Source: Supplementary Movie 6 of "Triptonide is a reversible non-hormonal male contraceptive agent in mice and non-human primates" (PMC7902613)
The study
The authors give triptonide, a compound purified from a Chinese medicinal herb, by mouth to adult male mice and cynomolgus monkeys (Macaca fascicularis), and examine sperm, testes, hormones and fertility during treatment and after it stops.

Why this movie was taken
It belongs to the monkey pilot dosing study. It shows ejaculated sperm from adult males given one oral dose of triptonide per day (0.1 mg/kg body weight) for 5 weeks; a separate movie shows vehicle controls at the same time. According to the methods, semen was collected by electrical stimulation, kept at 37 °C for 30 min, diluted in sperm medium and placed in a pre-warmed Makler counting chamber. There is one panel. No fluorescent marker is described, so the green is probably only the colour of the illumination or display. No clock or scale bar is visible in the two frames seen, and frame interval and scale are not given. The identification rests on caption and file order; no label confirms it.

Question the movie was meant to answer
What do the sperm look like, and how do they move, after 5 weeks of treatment?

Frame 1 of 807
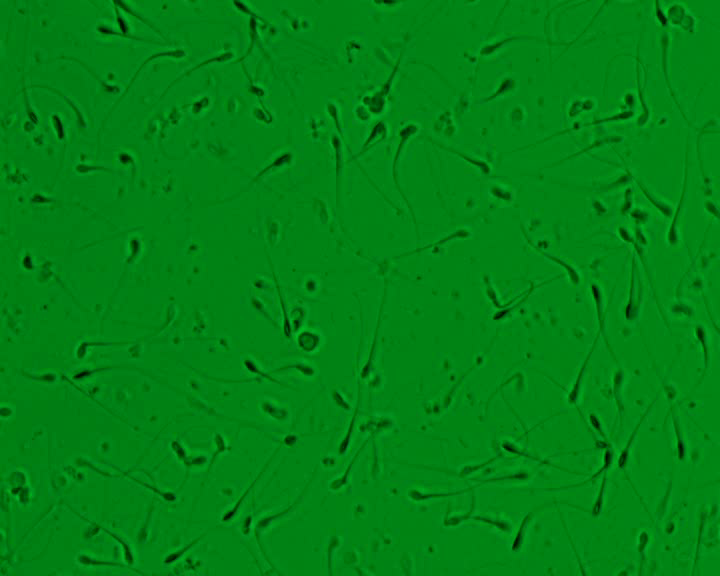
These ejaculated macaque sperm are the end product of spermatogenesis and epididymal maturation. Each normally carries a compact, flattened oval head, a midpiece packed with mitochondria, and a long flagellum whose dynein motors slide the axonemal microtubules to produce a travelling bend. Forward swimming requires a rigid neck, so that the beat pushes the head ahead. Spermatids build this architecture late in the testis, while shedding cytoplasm and aligning head with tail; work on triptonide in mice implicates the spermatid protein SPEM1 and its binding to junction plakoglobin in that step. Five weeks of dosing probably spans late spermatid remodelling and epididymal transit for most of these cells, so the movie tests whether the sperm come out malformed or unable to swim.

Sperm output clearly persists, since dozens of cells with heads and long tails fill the chamber. Many look roughly straight, but several have heads angled or hooked back at the neck, and one pair forms a sharp V, though overlap or tilt could mimic some bends. Rounded bodies and granular clumps among them may be immature germ cells, leukocytes or shed cytoplasm. One frame cannot show motility: a curved tail may be beating or stationary.

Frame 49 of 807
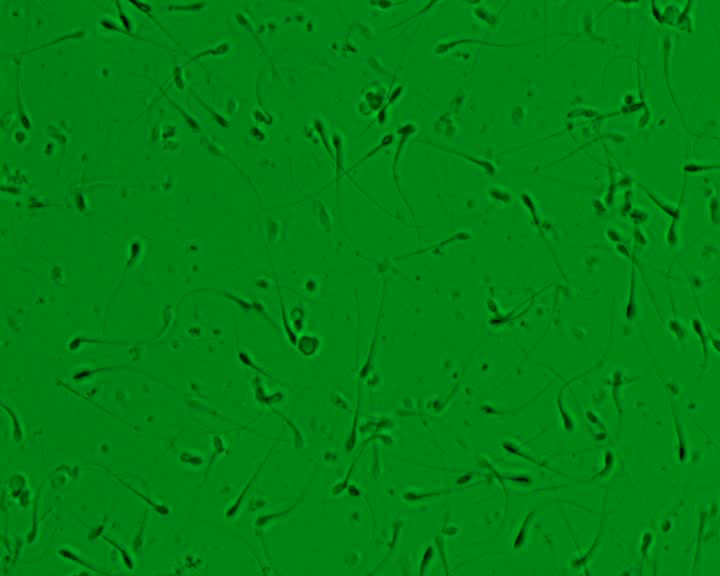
The sample holds a mixed population: a subset of sperm still generates productive flagellar beats, while many others barely travel. One cell in the left half of the chamber advances head first by about five head lengths, trailing a curved tail, and several other cells enter or leave the field. Another, nearer the top, progresses more slowly. Because these cells move independently while neighbours and round cells stay put, bulk fluid flow is not the explanation; dynein-driven sliding and ATP supply must work in at least some sperm.

Other sperm remain anchored in place, some with little tail displacement. At the far left, a sperm whose head is bent about 60° from its midpiece is crossed by a swimmer. Its head then swings into line, to within about 20°, and falls back to about 50° while its tail stays put. The head keeps most of its length in profile as it aligns, so a yielding neck fits better than a rigidly bent cell rolling about its axis. The non-travelling cells may be dead, structurally impaired or stuck to the glass. Treatment therefore has not abolished motility; whether it has reduced it needs the vehicle movie.

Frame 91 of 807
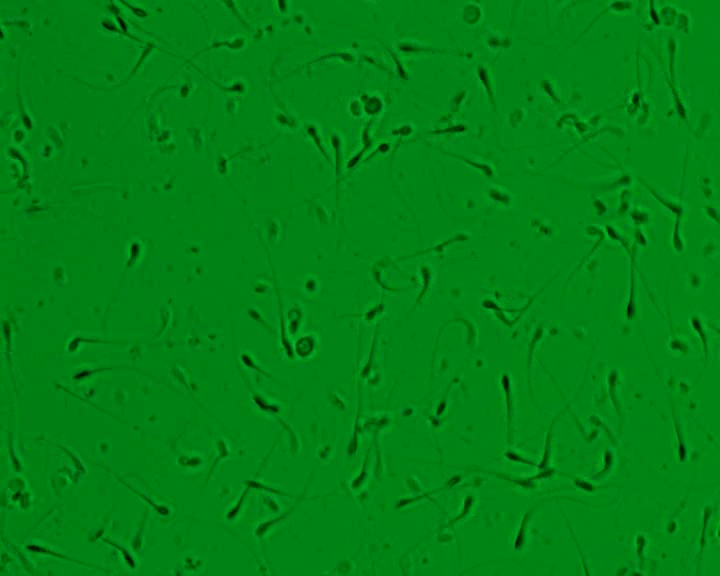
The motile sperm keep swimming through a largely stationary population, so dynein motors in these cells are still being supplied with ATP. Near the centre, two curved sperm appear side by side and move up the field by several head lengths over successive moments. The round cells and the long straight sperm beside them hold position, which again argues against flow. The swimmers curve differently from moment to moment, so at least some curved tails here are bends in the beat cycle, not fixed deformities.

Other cells separate beating from travelling. To the right of these swimmers, a compact shape opens into a V without leaving its spot, but a second head lies across the first sperm from the start, so overlap makes at least part of that V. By contrast, the sperm with the angled head at the left holds a steady bend of about 50° and keeps its place. Its head has already swung into line and back, so this looks like the resting posture of a yielding neck, not a rigid kink; immotility or adhesion could keep the cell still. The proportion of each type relative to controls remains unknown.

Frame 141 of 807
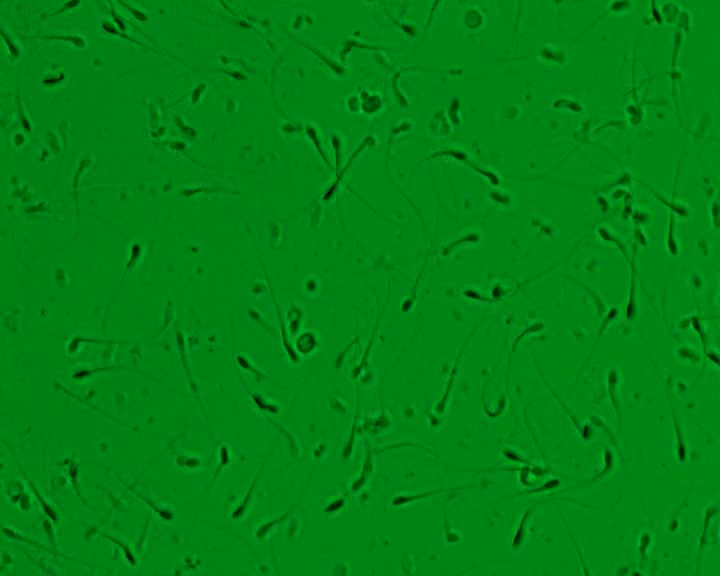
The population is still split: a few sperm convert flagellar beating into distance, and many do not. Near the centre, one newly arrived sperm advances head first with an almost straight tail, and a compact cell whose tail is hard to resolve travels steadily in a similar direction. Just above, another creeps forward by roughly two head lengths while its immediate neighbours hold still. Axonemes with some ATP supply can explain all three, and the slow one may be beating weakly or dragging against the glass.

The V right of centre now proves to be two sperm. One lies straight; the other, sharply bent just behind its head, probably swings that head upright until it shows as a dark, rounded body. Neither travels, so the bent cell yields at its neck or midpiece without gaining thrust. A separate V toward the bottom left is now a single sperm, so it was probably two crossing cells, showing how overlap can inflate the count of deformed sperm. The angle-headed cell at the far left holds its bend and position, as a neck with a bent resting posture would.

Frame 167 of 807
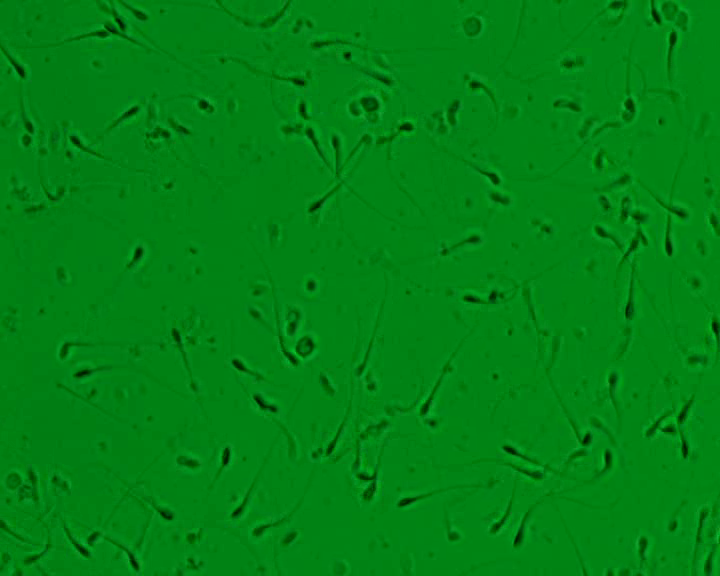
The sperm show a range of propulsion as well as a motile/immotile split. Some axonemes drive cells so fast that they appear and vanish between neighbouring moments, while others yield only a creep. In the crossed group above centre, the lower sperm slides head first about one head length while its neighbours hold still. Near the lower right, another creeps one or two head lengths past an unmoving pair. Weak beating or drag against the glass could explain either.

A tightly hooked sperm beside that pair appears to straighten into an extended cell, then slows almost to rest. If it is the same cell, that hook was a transient bend or turn, not a fixed deformity. Right of centre, the straight sperm still lies against its bent partner, whose head now shows as a dark round body, probably seen nearly end on; the two have not separated. The angle-headed sperm at the far left slides over half a head length, head end leading, while its nearest neighbour stays put and its bend is kept or slightly deepened. It is therefore not firmly glued along its length; weak beating or a tug on its tail could move it.

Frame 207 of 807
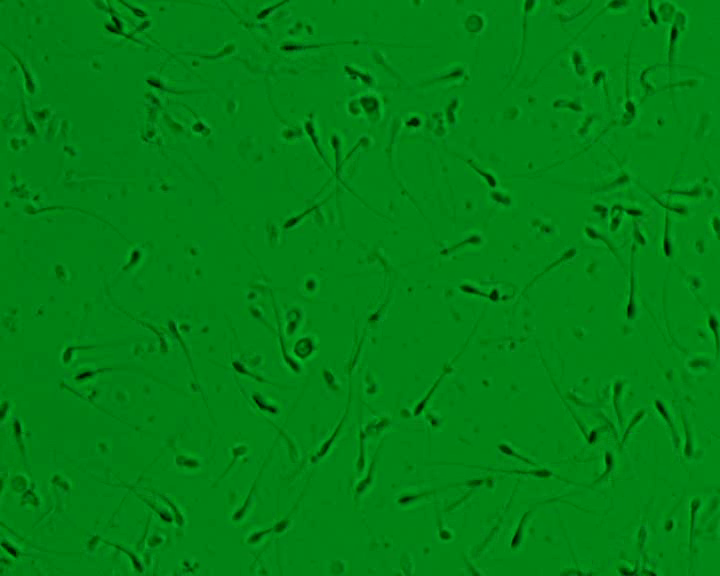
Some sperm sustain propulsion over long distances, so their ATP supply and bend propagation are holding up. One travels past the crossed group toward the centre, covering about ten head lengths as its head swings from side to side, while the round cells around it stay still. In the crossed group itself, the lower sperm creeps another one to two head lengths and the others barely move. That is the slow end of the range, from a weak beat or drag.

At the lower right, the three-sperm cluster breaks up quickly: one sperm remains, swaying slightly, while others leave or pass through. Those cells were therefore probably crossing rather than firmly agglutinated. The sperm I described as straightening beside the nearby pair is hard to separate from these passing swimmers, so that single-cell reading is weak. The angle-headed sperm at the far left keeps its bend and position. Above it, a sperm whose head lay in line with its tail in the first frames now tilts at the neck after a swimmer brushes past; a yielding neck or a tilt out of the focal plane would fit.

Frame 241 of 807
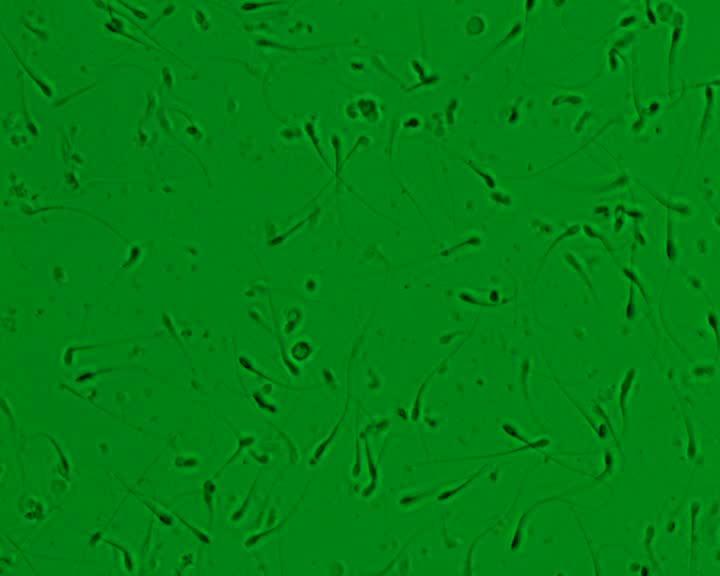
Propulsion and turning can be separated in this interval, because some flagella drive a cell forward while others only swing it. Just below the compact cells right of centre, one sperm probably advances head first over several successive moments, past a downward-pointing sperm that does not move. The lower sperm of the crossed group also keeps creeping, another one or two head lengths away from its three static partners. Its steady, slow progress argues against complete adhesion and fits a weak beat or drag on the glass.

Near the bottom right, a crossed pair shifts by about two head lengths. The long-tailed member swings its head sideways while its distal tail stays nearly in place. Either its own beat turns it around a tethered tail or its moving neighbour pushes it, so this displacement is not good evidence of forward swimming.

The angle-headed sperm at the far left is unchanged. Its bend is steady at rest, but the early swing of its head into line shows that the neck can yield, so this is not simply a rigid kink.

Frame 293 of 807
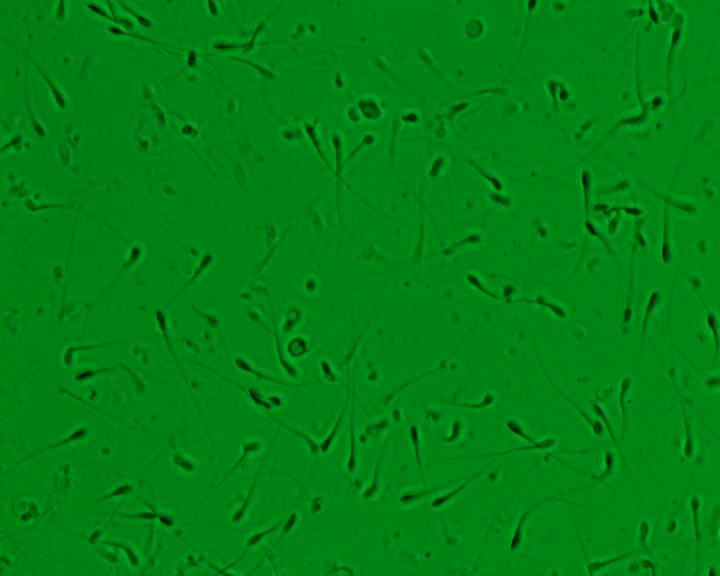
Motile sperm still swim among cells that do not travel, and their speeds still vary widely. Right of centre, one sperm advances head first by about five head lengths, past a head-down neighbour that stays put. Its axoneme still generates net thrust, though weak beating or drag could limit it. A faster swimmer probably crosses the compact cluster and stops against the stationary pair at the upper right, so a stalled cell need not be an immotile one.

Near the centre, a sperm swings its head about one head length while its tail stays beside a compact cell. This fits beating against a tether, although a newly arrived sperm touching its tail may push it.

The lower sperm of the crossed group shifts only slightly and blurs, probably leaving the focal plane. The angle-headed sperm keeps its bend, while a new V at lower centre comes from two heads meeting.

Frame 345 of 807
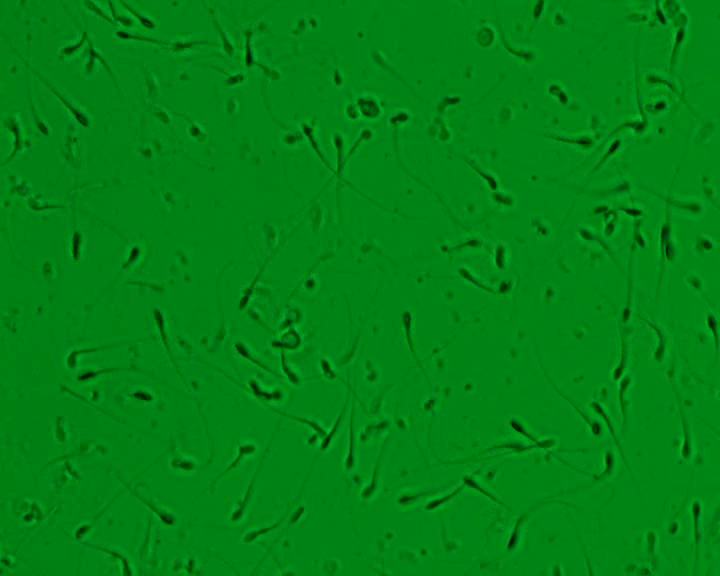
Sustained propulsion again comes in different gaits. Right of centre, the sperm whose tail lay against a stationary curved neighbour swims away head first, covering about five head lengths at a steady pace while its tail goes from curved to nearly straight. That curvature was therefore beating or steering, not a fixed bend, and the contact was not firm agglutination. Its neighbour keeps its curve and does not follow.

A compact cell travels a similar distance past stationary sperm. Its flagellum is hard to resolve, so it is probably a sperm with its tail out of focus, though local drift at another depth cannot be excluded. Other cells flash through too fast to track.

The lower sperm of the crossed group sharpens again about two head lengths further on, supporting my focal-plane reading and showing that its slow axonemal drive persists. Its three partners and the angle-headed sperm at far left remain in place, the latter still bent.

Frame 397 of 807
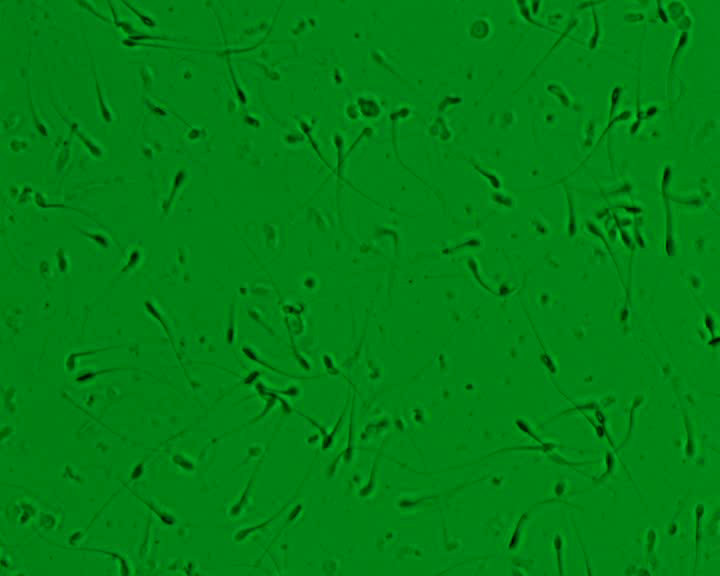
The motile sperm sustain steady thrust, and one now shows the flagellum behind it. The compact cell right of centre glides about six head lengths at nearly constant speed, then comes into view with a long, nearly straight trailing tail. That supports my reading that such cells are sperm with tails out of focus, not drifting round cells. A head-down sperm approaching the cluster at the right is somewhat faster, while the head-up sperm near the centre swims about five head lengths before blurring, probably leaving the focal plane.

The curved sperm beside the dark body is not fixed: it straightens briefly, then bends again without travelling, so it is probably beating while tethered, or rolling. At lower centre, two members of the converging group have gone, which argues against firm agglutination. The crossed group's lower sperm creeps on, and the angle-headed sperm stays bent and still.

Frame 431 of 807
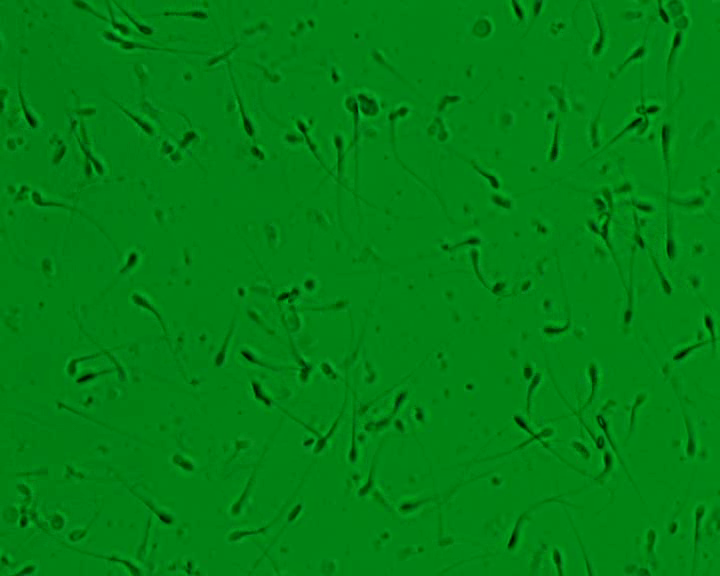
The flagella of some sperm are now turning large side-to-side bends into forward progress. Between the two angle-headed cells at the left, what is probably one sperm works head first toward the lower one, over about eight head lengths. Its head swings alternately from side to side and its tail reverses curve each time, so much of the stroke goes into lateral movement and net progress is slow. The static cells beside it argue against flow.

Right of centre, a downward swimmer goes from nearly straight to sharply hooked within the last moments. A single snapshot would count it as bent, yet the bend is transient, from the beat or perhaps a yielding midpiece. Both angle-headed cells stay bent and in place, even as the swimmer crosses the lower one, so a passing sperm does not always swing a neck that has yielded before.

Most of the lower-centre cluster has dispersed, and the crossed group's right-hand member is gone while another sperm swims up beside the rounded clump, so not all its partners were permanently static.

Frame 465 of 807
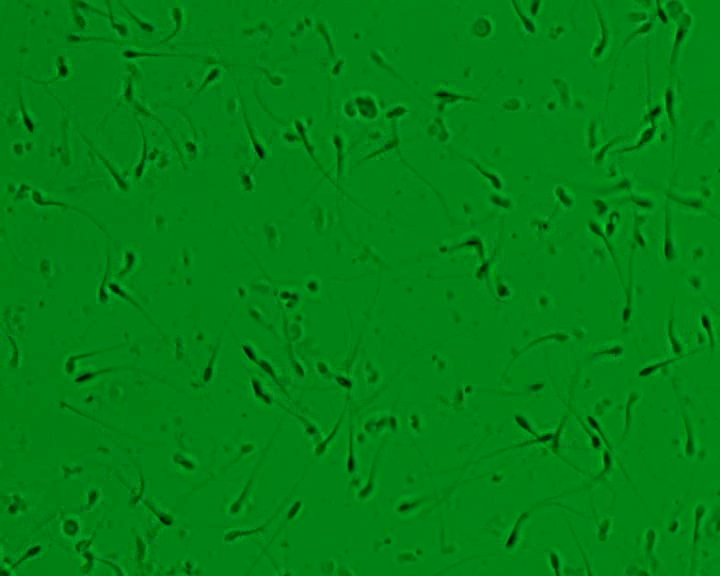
Flagellar bending here reorients sperm as well as driving them forward, and a bend at the head end can again prove temporary. Between the two angle-headed cells at the left, a sperm with its neck region bent to one side straightens. It then probably shortens to a compact profile, reappears straight and has moved head first by only one or two head lengths. A tilt or roll would explain the shortening, and weak thrust or glass drag the small gain. A second swimmer probably curves around the stationary compact cell above it and finishes head down beside it, showing that swimmers here can change course.

At the right, a left-pointing sperm creeps about two head lengths past stationary cells, so its axoneme still delivers slow net propulsion, while the crossed pair at the lower right stays where it is. Both angle-headed cells keep their bends and positions, unlike the straightening cell; immotility or adhesion could explain their stillness.

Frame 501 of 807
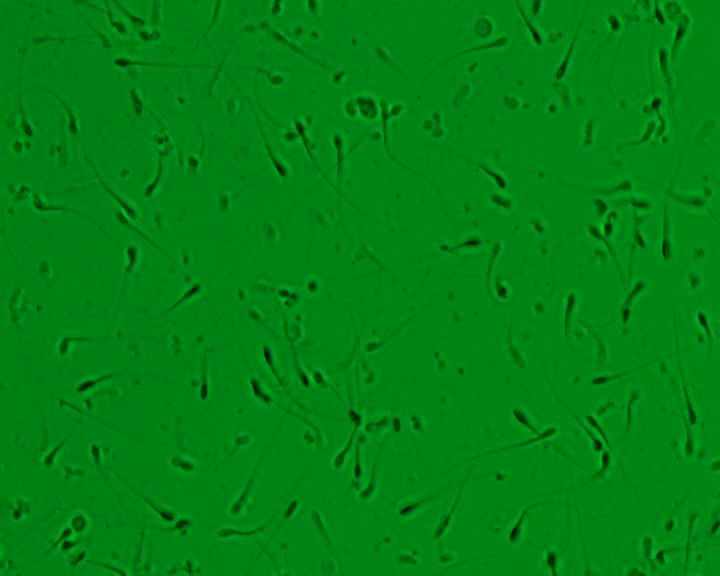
Straight-line propulsion and sharp turning both appear here, so some flagella can keep up a regular beat and others can change its symmetry. One sperm leaves the group left of centre and swims head first for about ten head lengths at a nearly even pace, ending beside a straight, slowly creeping sperm near the upper angle-headed cell. As it passes, the sperm it overlapped shifts back about one head length and then rests, probably pushed or reoriented by contact. The head-up sperm below the compact cell stalls against it and bends at the neck. It then probably curls into a hook and swims off up and to the right, so that bend was a turn rather than a malformation.

The lower angle-headed cell at last moves a full head length, and a swimmer appears to push it. That swimmer runs against its head, works between it and its straight neighbour and leaves below; as it passes, the head and tail jump aside together and then rest. The bend survives, so the cell was not firmly stuck to the glass, and this time its neck passed the push on to its tail. The upper one stays still and bent.

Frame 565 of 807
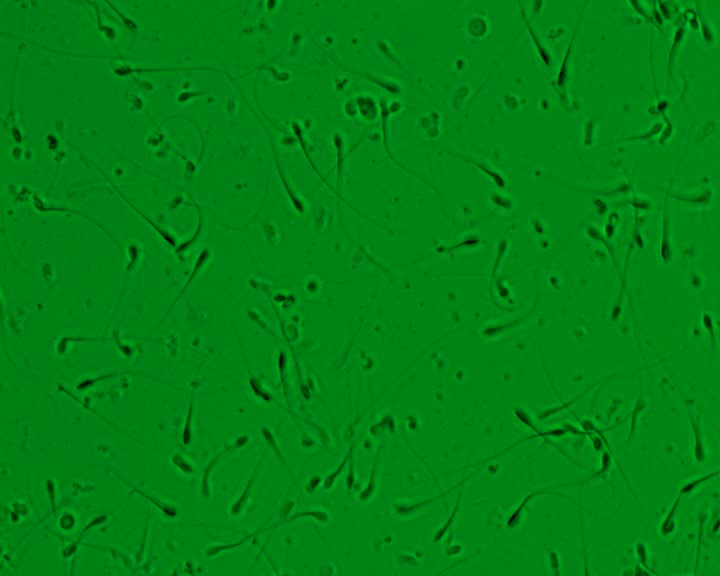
Slow but continuing flagellar drive shows up here in cells that single snapshots would count as static. Left of centre, a head-down sperm advances about three head lengths at a steady pace, its head and tail swaying from side to side as it goes. Its axoneme is working, but weak beating or glass drag probably limits the gain. Above it, an upward-pointing sperm first jumps about two head lengths, then stalls beside a small particle while its tail alternately curves and straightens. That fits a live flagellum beating against a tether or obstacle, not loss of ATP.

The straight sperm near the upper angle-headed cell creeps on by about three head lengths. Its head then meets a curved sperm's, making a false V. Another swimmer probably descends to the lower angle-headed cell's tail. Both angle-headed cells keep their bends and positions, so the lower one's shift ended when the swimmer that pushed it had passed.

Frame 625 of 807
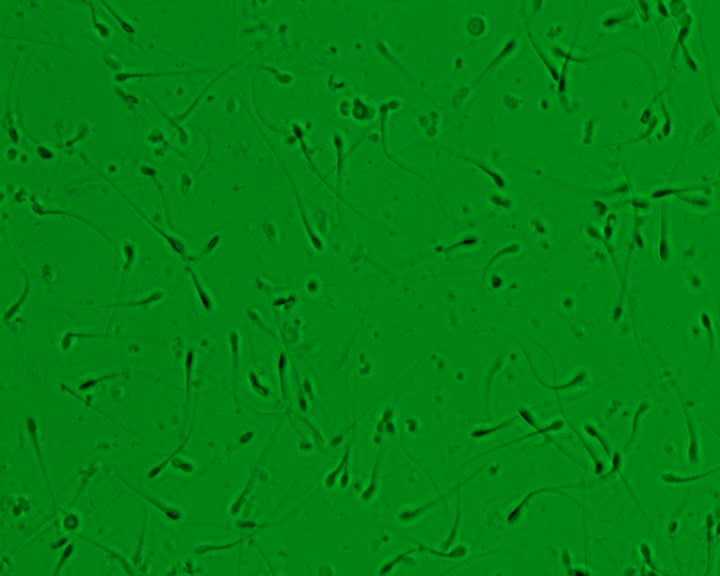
Flagella of very different output now work side by side, and the angle-headed cells respond to neither swimming nor contact. At the left, one sperm probably swims head down past the lower angle-headed cell, covering about ten head lengths at an even pace before it is lost among others. Later another enters from the left edge, runs against the head of that same cell, passes over its neck and swims on, covering about nine head lengths in all. The cell's bend and position barely change, so its neck, which gave way early in the movie, withstands this contact. The upper one also stays bent in place.

Slow drive also persists: the head-down sperm left of centre creeps another three head lengths. A second head-down sperm reaches a stationary compact cell, deflects and moves on beside it, so the obstacle redirects its weak thrust rather than trapping it. Another swimmer curls, turns and finishes head up along its tail, making the pair resemble one two-headed cell. The false V near the straight sperm also resolves: one cell, probably the curved one, straightens and moves away head down, so it was neither malformed nor agglutinated.

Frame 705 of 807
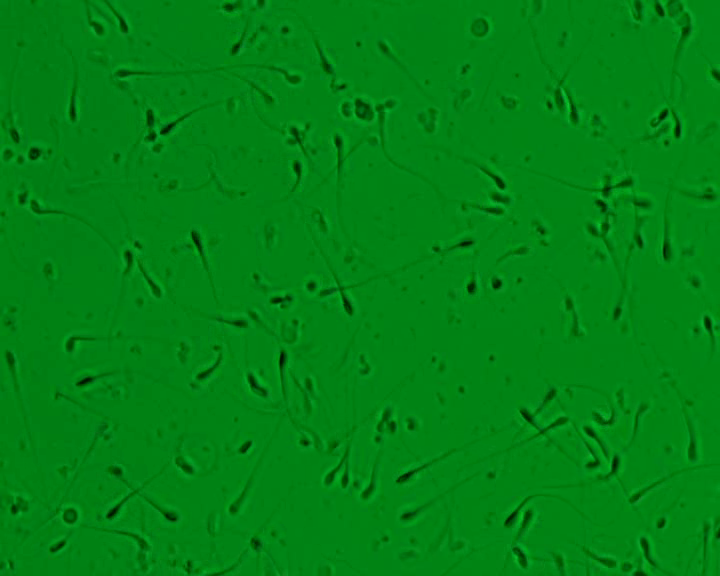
Slow axonemal drive, sustained over many moments, carries some sperm well clear of cells they had overlapped. At the lower right, a left-pointing sperm creeps steadily head first for about five head lengths, roughly one every 16 frames, away from the crossed pair it had overlapped. It appears to be the sperm that has crept in from the right since about frame 400, so a weak flagellum can keep working for a long time. The pair itself stays crossed and still. Left of centre, the head-down sperm gains another four head lengths and passes the compact cell. A left-pointing swimmer then probably crosses it, making a temporary X.

Flagellar bending can be extreme yet brief. Right of the upper angle-headed cell, a sperm bends into a strong hook as it turns beside a straight, head-up one. The two overlap for a few moments as a false ring, while the head-up cell stays nearly straight. A strongly asymmetric beat would drive such a turn.

Both angle-headed cells keep their bends and positions, in contrast to these transient shapes; adhesion or immotility could still hold them in place.

